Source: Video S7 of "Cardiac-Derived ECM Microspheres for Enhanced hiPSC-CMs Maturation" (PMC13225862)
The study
The authors make porous microspheres (about 210-233 µm across) from decellularized pig heart extracellular matrix by electrospraying, and culture cardiomyocytes derived from human induced pluripotent stem cells (hiPSC-CMs) on them for up to 8 months, to test how this 3D support affects the cells' maturation.

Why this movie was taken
It is one of a series of brightfield videos (days 30 to 240) following the contractile behaviour of the same type of culture; this one is day 120. There is no fluorescent marker: the cell line carries a GCaMP calcium sensor, but it is not imaged here. No electrical pacing or drug is described. Single panel; scale bar 200 µm. The methods state recording at 100 frames per second on a temperature-controlled stage, but no clock is printed and the file has many repeated frames, so real elapsed time is uncertain. The curved borders of the field are not labelled.

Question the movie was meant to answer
At this culture age, is there any movement of the cell-microsphere material, and if so where, how often, how regular, and how does it compare between regions?

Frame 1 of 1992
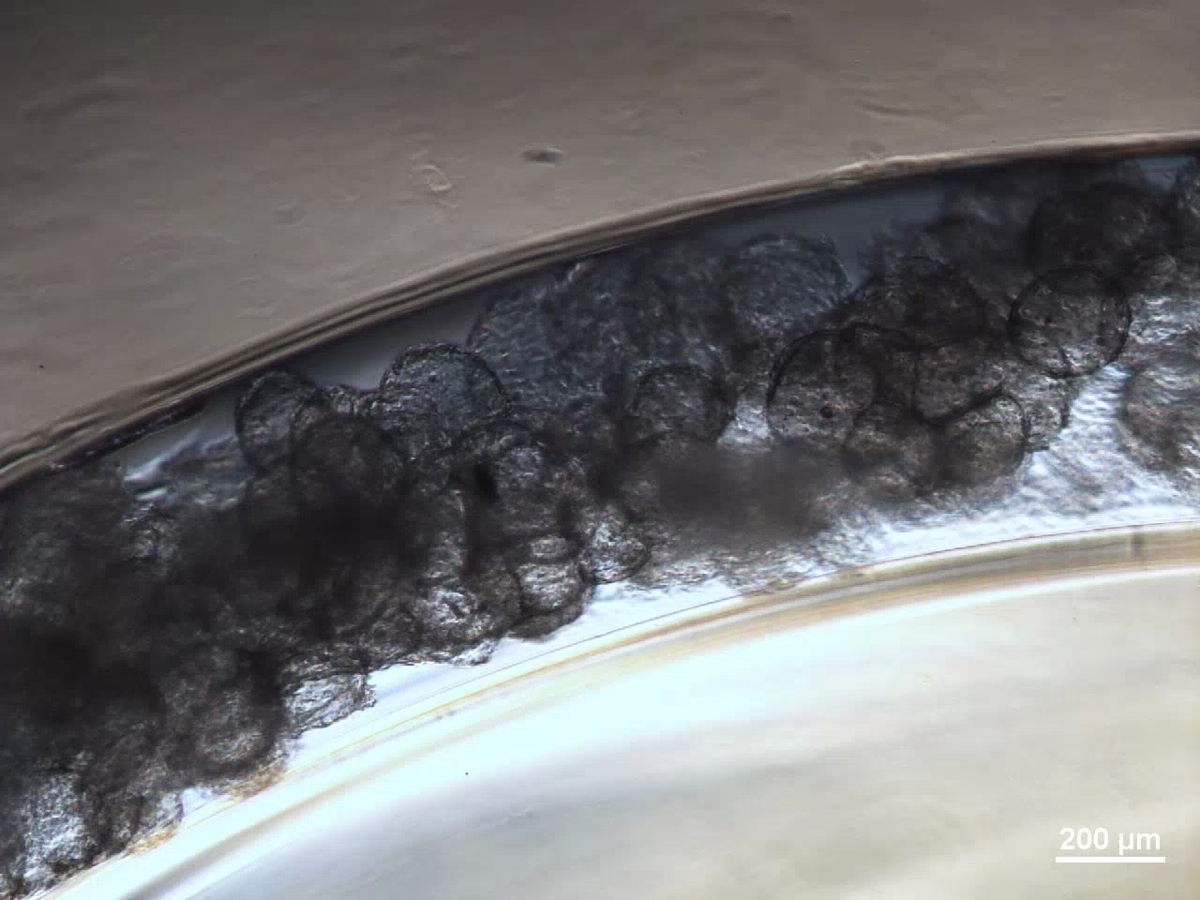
Cardiomyocytes made from human induced pluripotent stem cells are living here, at day 120, on porous beads of decellularized pig heart matrix, which give them a three-dimensional, heart-derived surface to grip. The rounded bodies are roughly 200 µm across, matching the microspheres, and they are packed against one another in a continuous mass several layers deep, held between two curved, unlabelled borders. Granular, fibrous-looking material roughens many bead outlines and fills the gaps between them. It is probably cells plus the matrix they have deposited, but without a marker I cannot separate cells from scaffold, and the darkest zones are simply where overlapping layers block the light.

In such cells generally, a spontaneous action potential lets calcium in, calcium release from the sarcoplasmic reticulum amplifies it, and sarcomeres shorten until the calcium is pumped away. Gap junctions can pass the excitation on, while adhesions transmit the pull to the matrix. With no pacing or drug described, any rhythm would have to come from the culture itself.

The movie therefore tests whether this aged construct still contracts, and whether its regions beat together, separately or not at all. One still frame shows an intact, crowded construct, but cannot say whether it is relaxed or mid-contraction.

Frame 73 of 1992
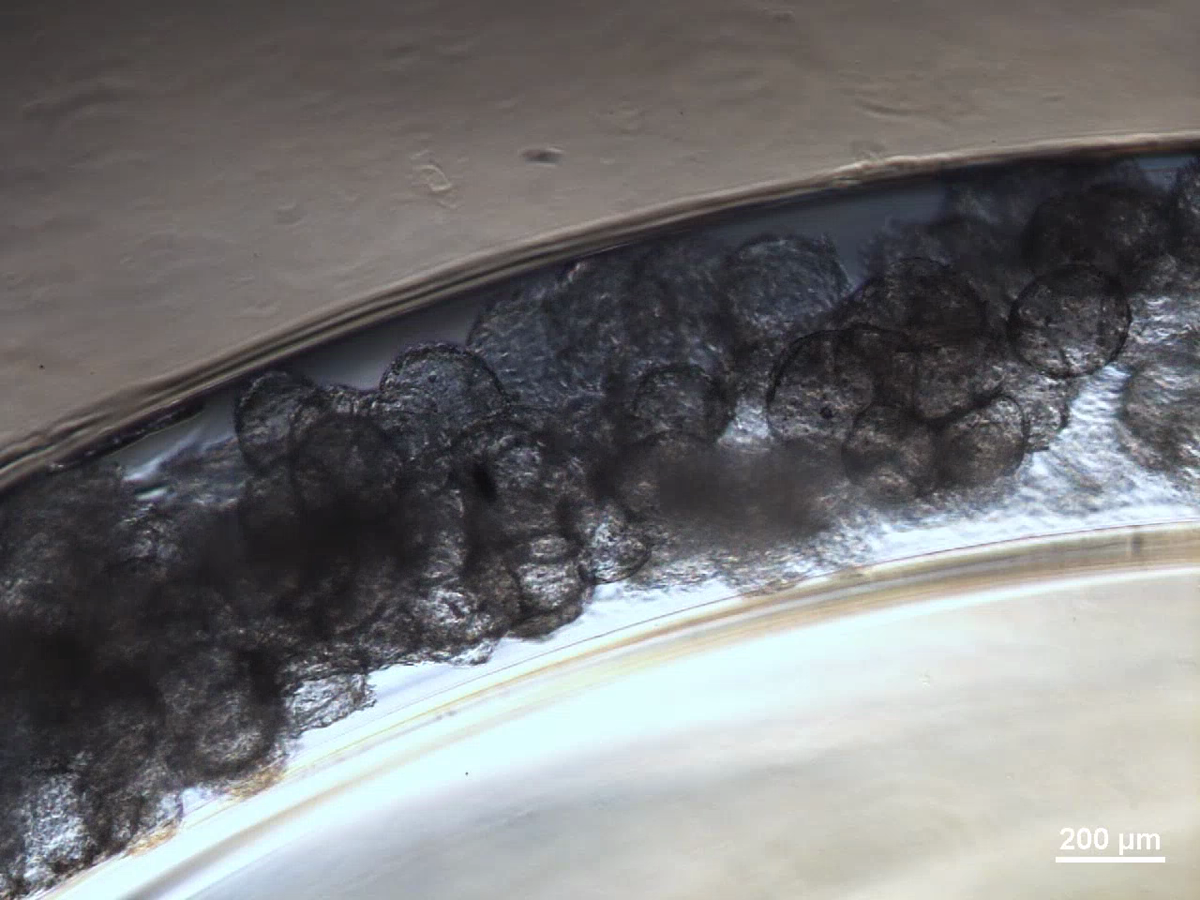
Cardiomyocytes across the construct go through one full beat here, pulling the beads they grip and letting them go. Around frames 25 to 41 the bead nearest the outer border and the lobed inner beads are drawn about 13 µm toward that border and the ragged inner tissue edge about 10 µm. By frame 65 all are back at rest, while both borders and the specks beyond them stay put, so stage drift is excluded. This out-and-back movement fits sarcomere shortening and relaxation against compliant, linked matrix, not migration, creep or remodelling.

The sharply outlined beads farther along the band move in the same beat, but differently: they first shift about 4 µm along the band away from the central cluster, then about 7 µm toward the inner border. They are still displaced at frame 53, when the central beads are mostly released. A rigid block sliding as one could not do this. Active cells in both regions or bending of the linked tissue could. One beat shows that the aged culture contracts but gives no rate or regularity.

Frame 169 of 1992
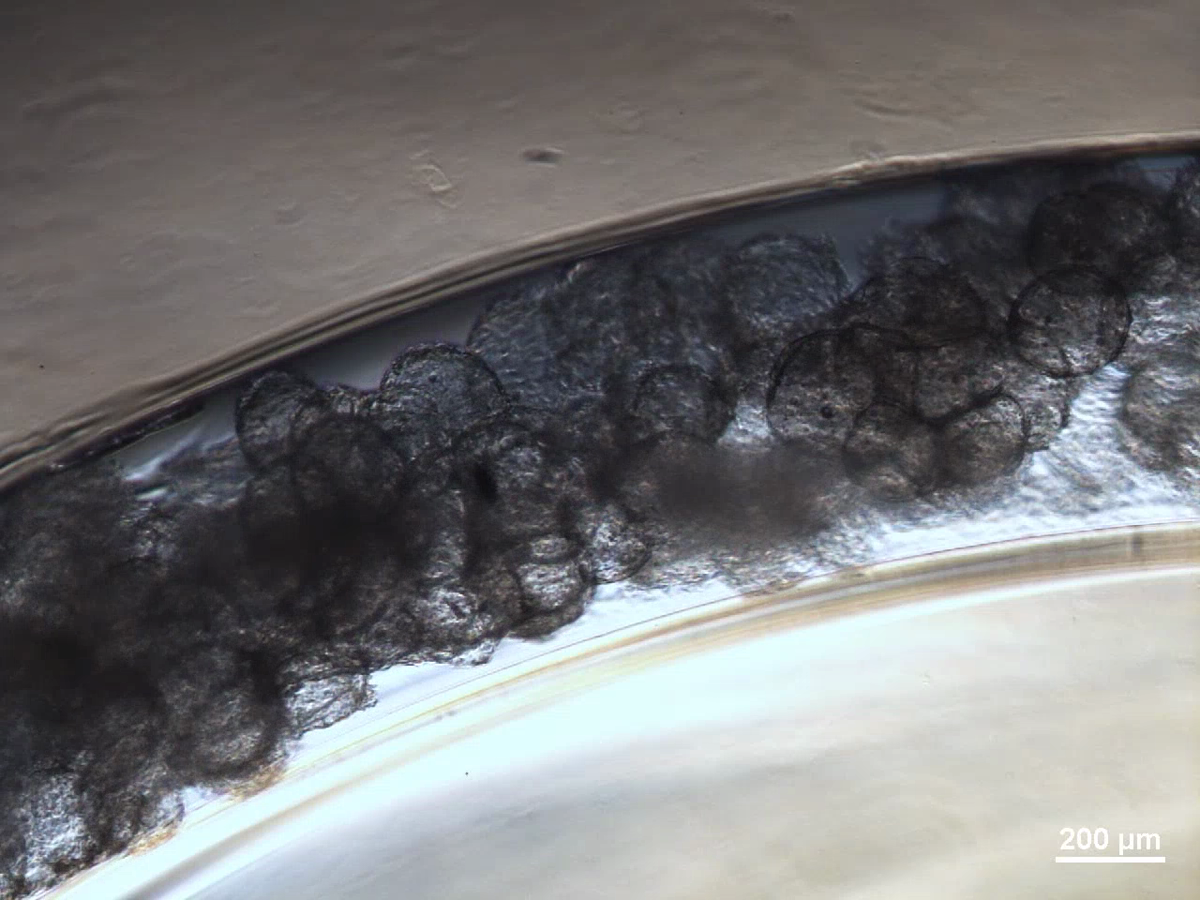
The cardiomyocytes are mechanically at rest for nearly all of this interval. Between frames 73 and 157 the bead nearest the outer border, the lobed inner beads, the ragged tissue edge and the sharply rimmed beads all hold their positions to within about half a micrometre, so the construct has recoiled fully from its first beat and neither creeps nor settles. Such a hold fits relaxed cells with low calcium awaiting the next spontaneous excitation, though brightfield cannot show calcium.

At the end, from about frame 161, the resting phase breaks. Tissue at the end of the band farthest from the sharply rimmed group shifts about 1 µm toward the central cluster, the ragged flap on the inner edge about 2.5 µm and the inner tissue edge about 1.5 µm along the band. The outermost bead and the sharply rimmed beads have hardly moved. This is probably the start of a beat, beginning at that end or on the inner side and not everywhere at once, although one onset cannot show where excitation arises.

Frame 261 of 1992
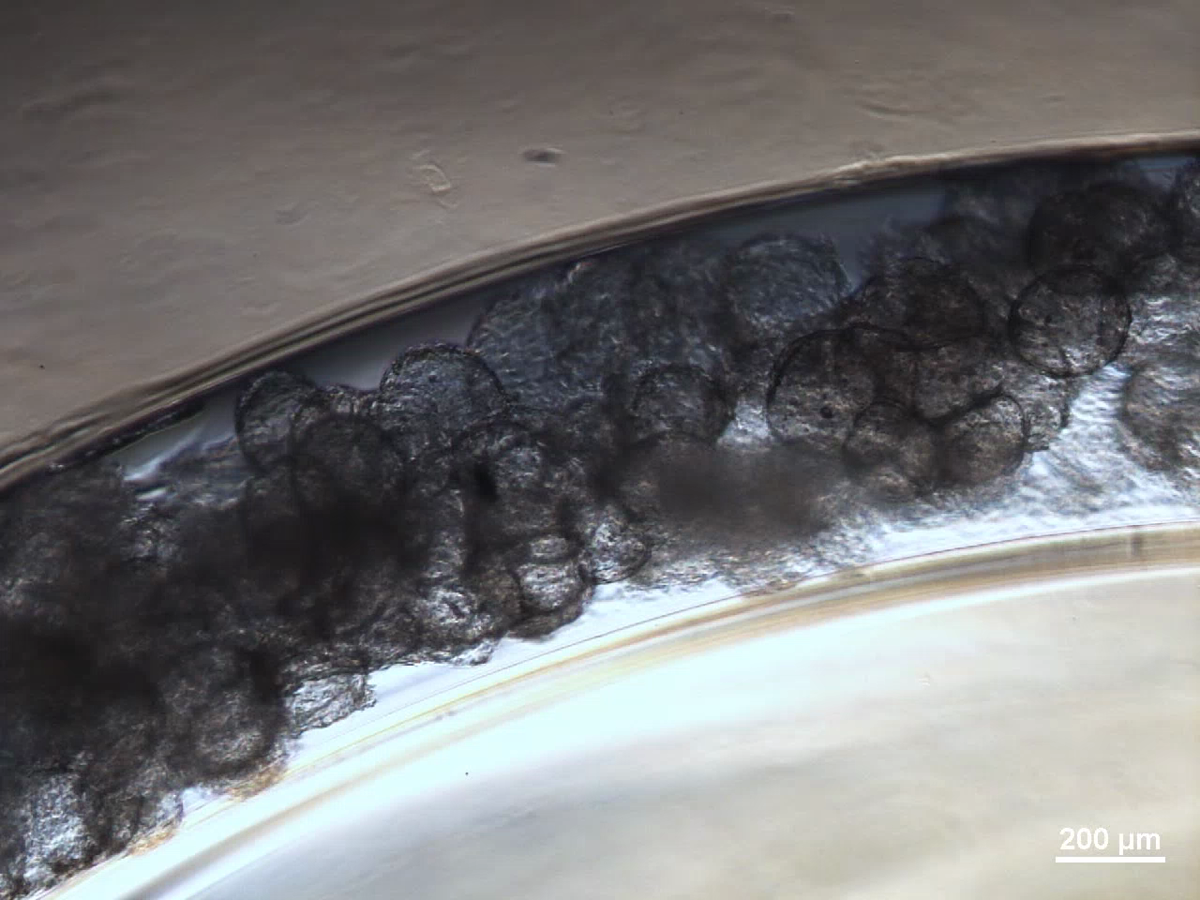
The cardiomyocytes go through a whole beat, a quick pull and release followed by a long rest. From frame 173 to a peak around 185 to 193 the bead nearest the outer border is drawn about 16 µm toward that border, the lobed beads about 14 µm and the ragged tissue edge about 12 µm. They are close to rest by frame 197 and hold still from about frame 220, while both borders stay fixed. The beads keep their neighbours, so force is carried through linked cells and matrix, whose recoil probably helps the return.

The sharply rimmed beads beat too, shifting about 7 µm toward the inner border, opposite to the central cluster. They are still about 5 µm out at frame 197, when the central beads have nearly recovered, and return about one new picture later. Contraction is therefore not confined to the centre, and its timing differs a little along the band. Later excitation, slower relaxation or viscoelastic lag could each cause that delay. This beat starts about 150 frames after the first, which alone cannot establish regularity.

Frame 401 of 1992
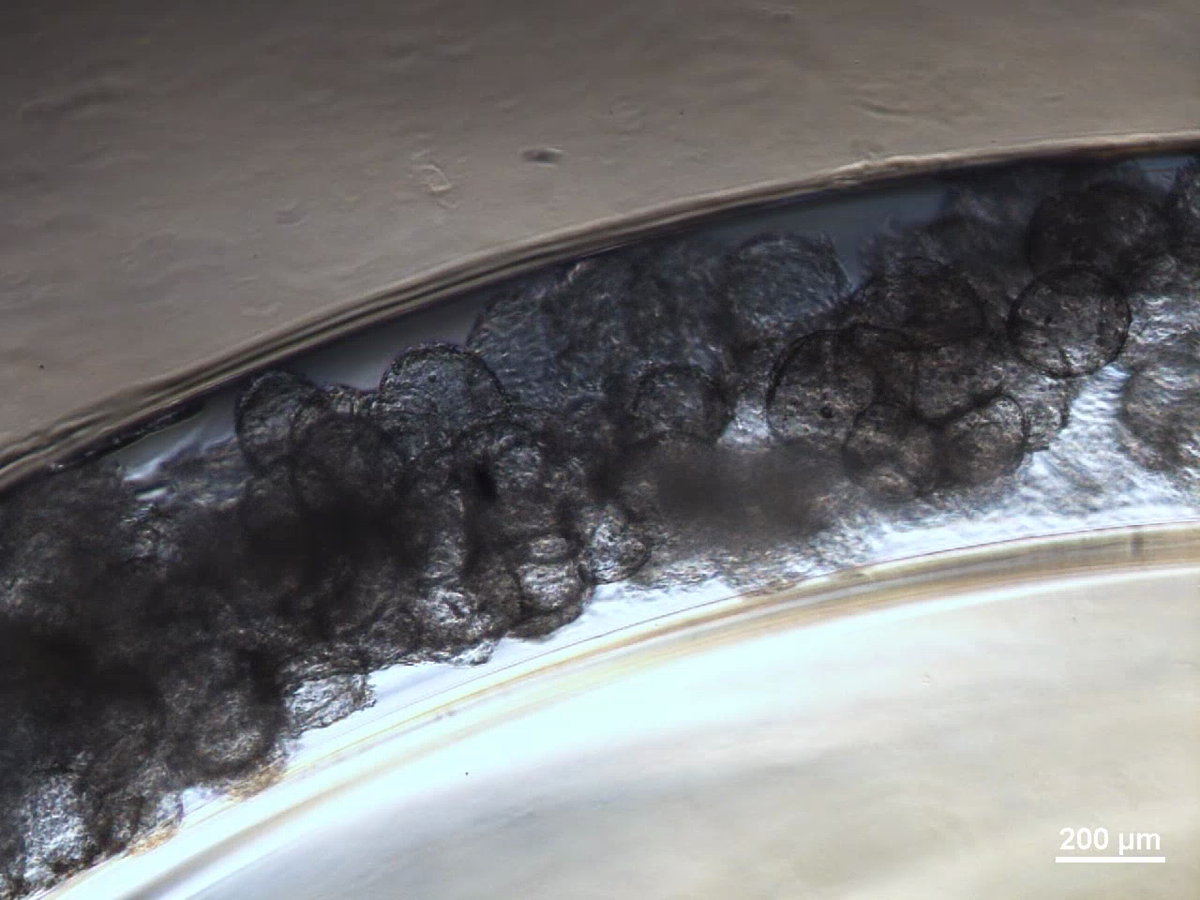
The cardiomyocytes beat once, about midway through this interval, with rest on either side. The pull begins by frame 321 and peaks around 333 to 341, when the bead nearest the outer border is drawn about 16 µm toward it, the lobed beads about 14 µm and the ragged tissue edge about 12 µm. By frame 357 they are within half a micrometre of rest and they stay there, while the borders and a nearby speck stay fixed.

The same direction, size and full return as before suggest that the same contractile cells pull on the same linked beads, whose elastic recoil probably helps restore the resting position. The sharply rimmed beads take part in the opposite direction, about 7 µm toward the inner border, and are still almost fully displaced at frame 345, when the central beads are mostly released. Both regions have now moved together in three successive beats about 148 frames apart. That supports a regular spontaneous rhythm, with the sharply rimmed group again finishing later, although the uncertain clock prevents a rate in seconds.

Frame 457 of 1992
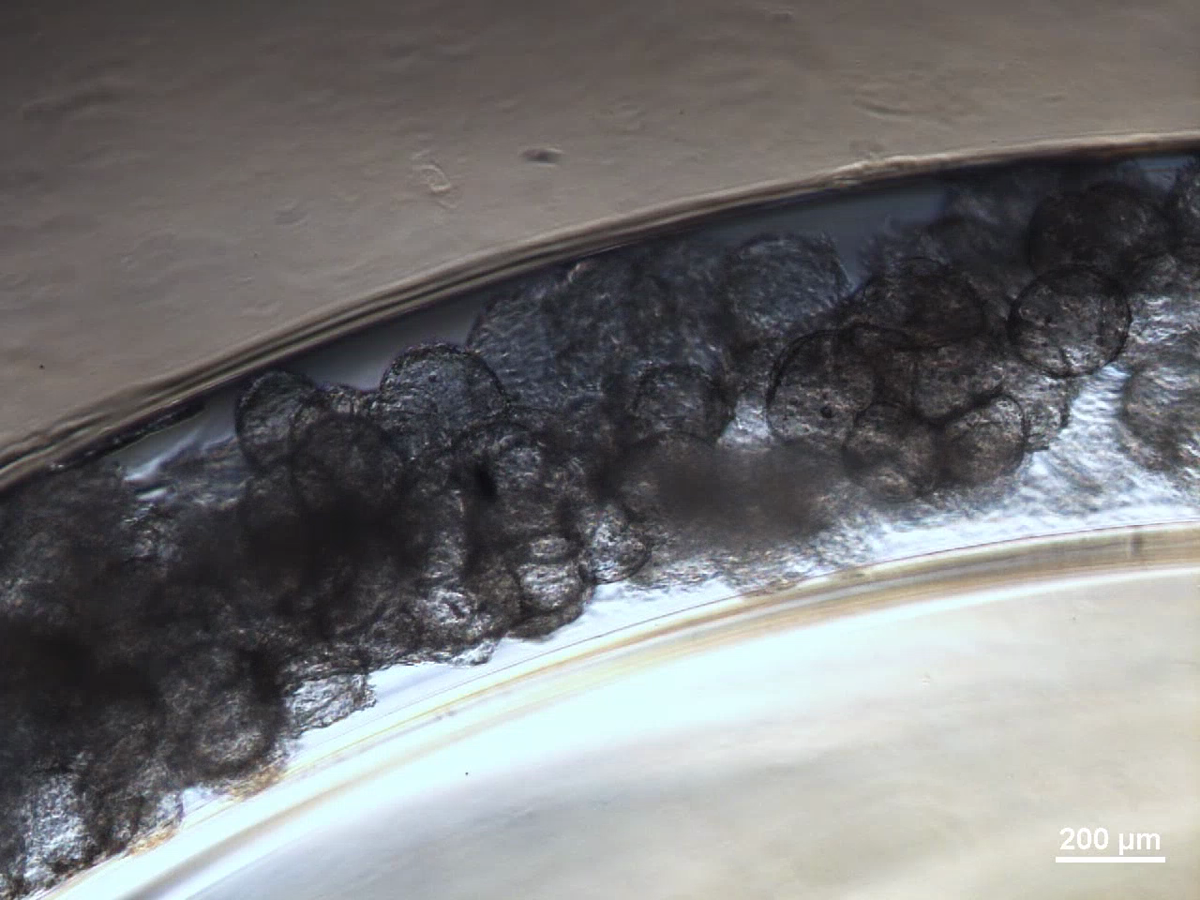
The cardiomyocytes stay mechanically quiet in both regions throughout this interval. The bead nearest the outer border, the lobed inner beads, the ragged tissue edge, the small bead beside the blurred mass and the sharply rimmed beads all hold their resting positions to within about a third of a micrometre, with no repeat of the 10 to 16 µm pull.

Returning to the same rest position suggests that the linked cells and matrix recoil elastically, without lasting rearrangement from the earlier pulls. The pause probably reflects low calcium in relaxed cells awaiting another spontaneous excitation, though brightfield cannot show that. The stillness also matters for the comparison between regions: the sharply rimmed beads do not beat on their own while the centre rests. With three beats so far about 148 frames apart, the next would be due soon after this interval if the rhythm is steady.

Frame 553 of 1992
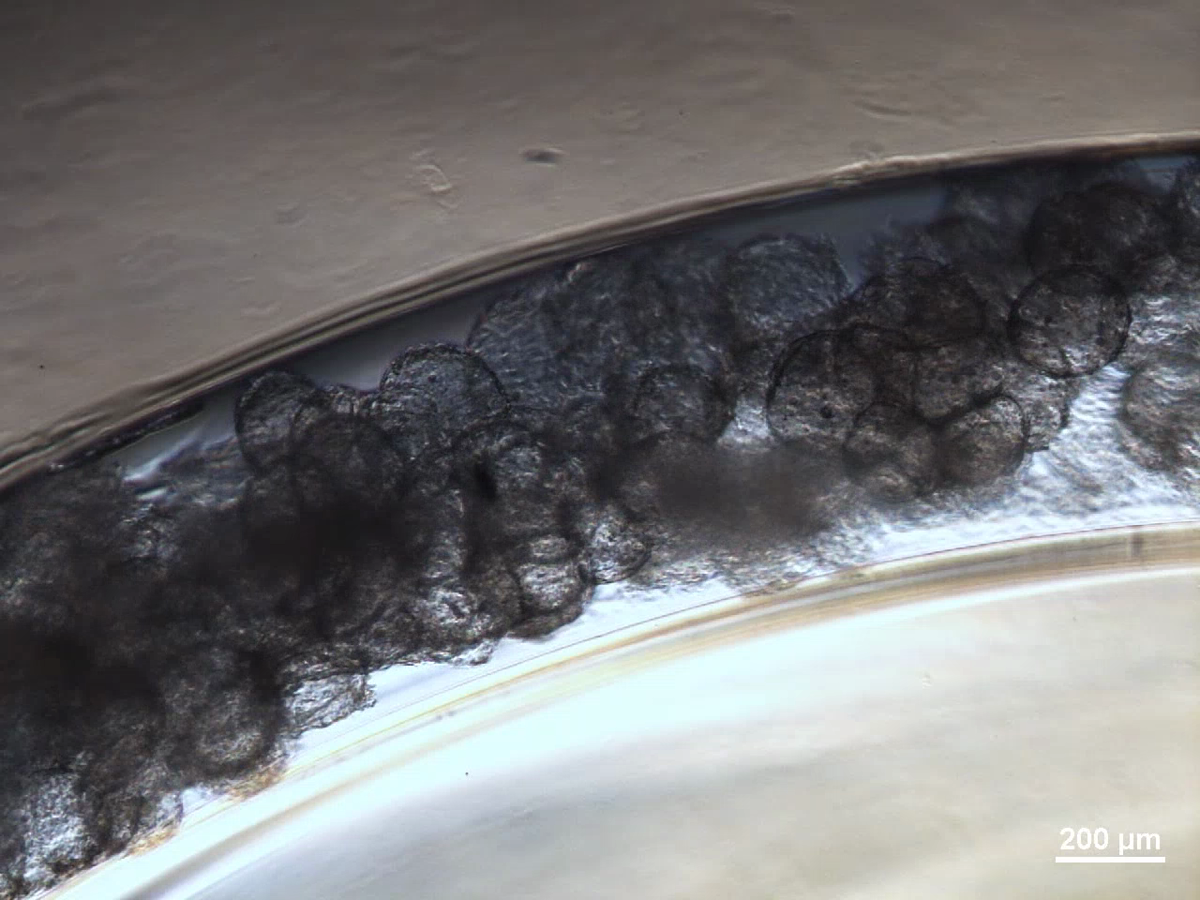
The cardiomyocytes beat again early in this interval, then rest. The pull starts by frame 461 and peaks around frame 489, when the bead nearest the outer border is drawn about 14 µm toward it, the lobed beads about 12.5 µm and the ragged tissue edge about 11 µm. At frames 501 to 509 they are still about 4 to 5 µm out, and by frame 513 they are back at rest, while the borders and the speck beyond them keep their places. Repeated pictures stretch this beat, so its length is unreliable.

The same direction and return suggest that the same linked cells and matrix are loaded each time, then recoil as calcium is probably pumped away. The onset follows the last by about 140 frames, close to the earlier gaps, so a steady spontaneous rhythm is well supported. The sharply rimmed beads shift along the band first, then about 7 µm toward the inner border. They remain there through frame 509 while the central beads are already letting go. They share the beat but move later and in the opposite direction.

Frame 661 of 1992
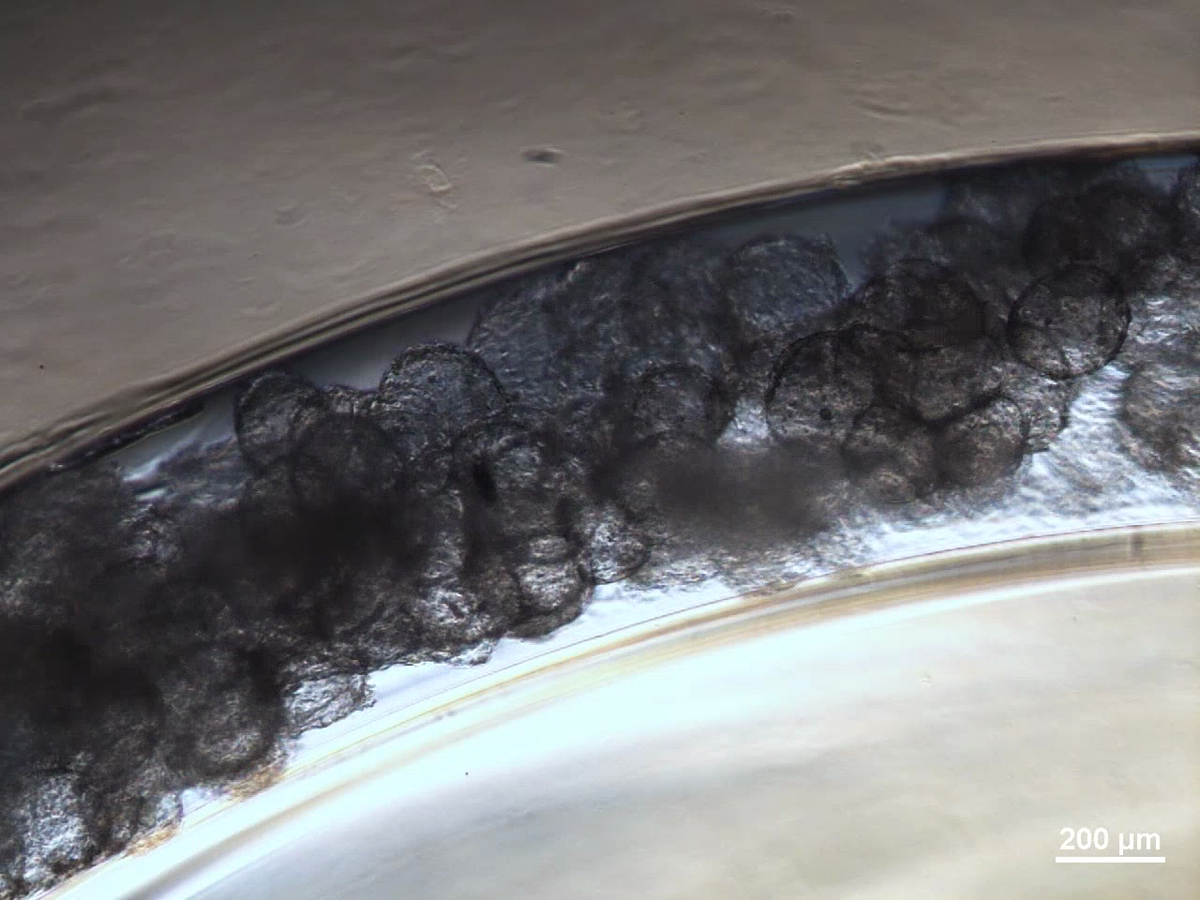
The cardiomyocytes rest through most of this interval, then beat once near its end. At frame 613 the end of the band farthest from the sharply rimmed beads has already moved about 4 µm toward the central cluster, while the central beads are only about 2 µm out. By frames 637 to 645 the bead nearest the outer border is drawn about 16 µm toward it, the lobed beads about 14 µm and the ragged tissue edge about 12 µm. By frame 661 they have almost returned, while both borders stay fixed. The outermost bead moves at least as far as the inner edge, so the cluster is carried outward across its whole thickness, not squeezed against a fixed outer side.

This onset comes about 150 frames after the last, which strengthens the case for a regular spontaneous rhythm. The sharply rimmed beads are drawn about 7 µm toward the inner border and are still about 2 µm out at frame 661. Their altered outlines then are the tail of the same beat, a later relaxation and not an independent one.

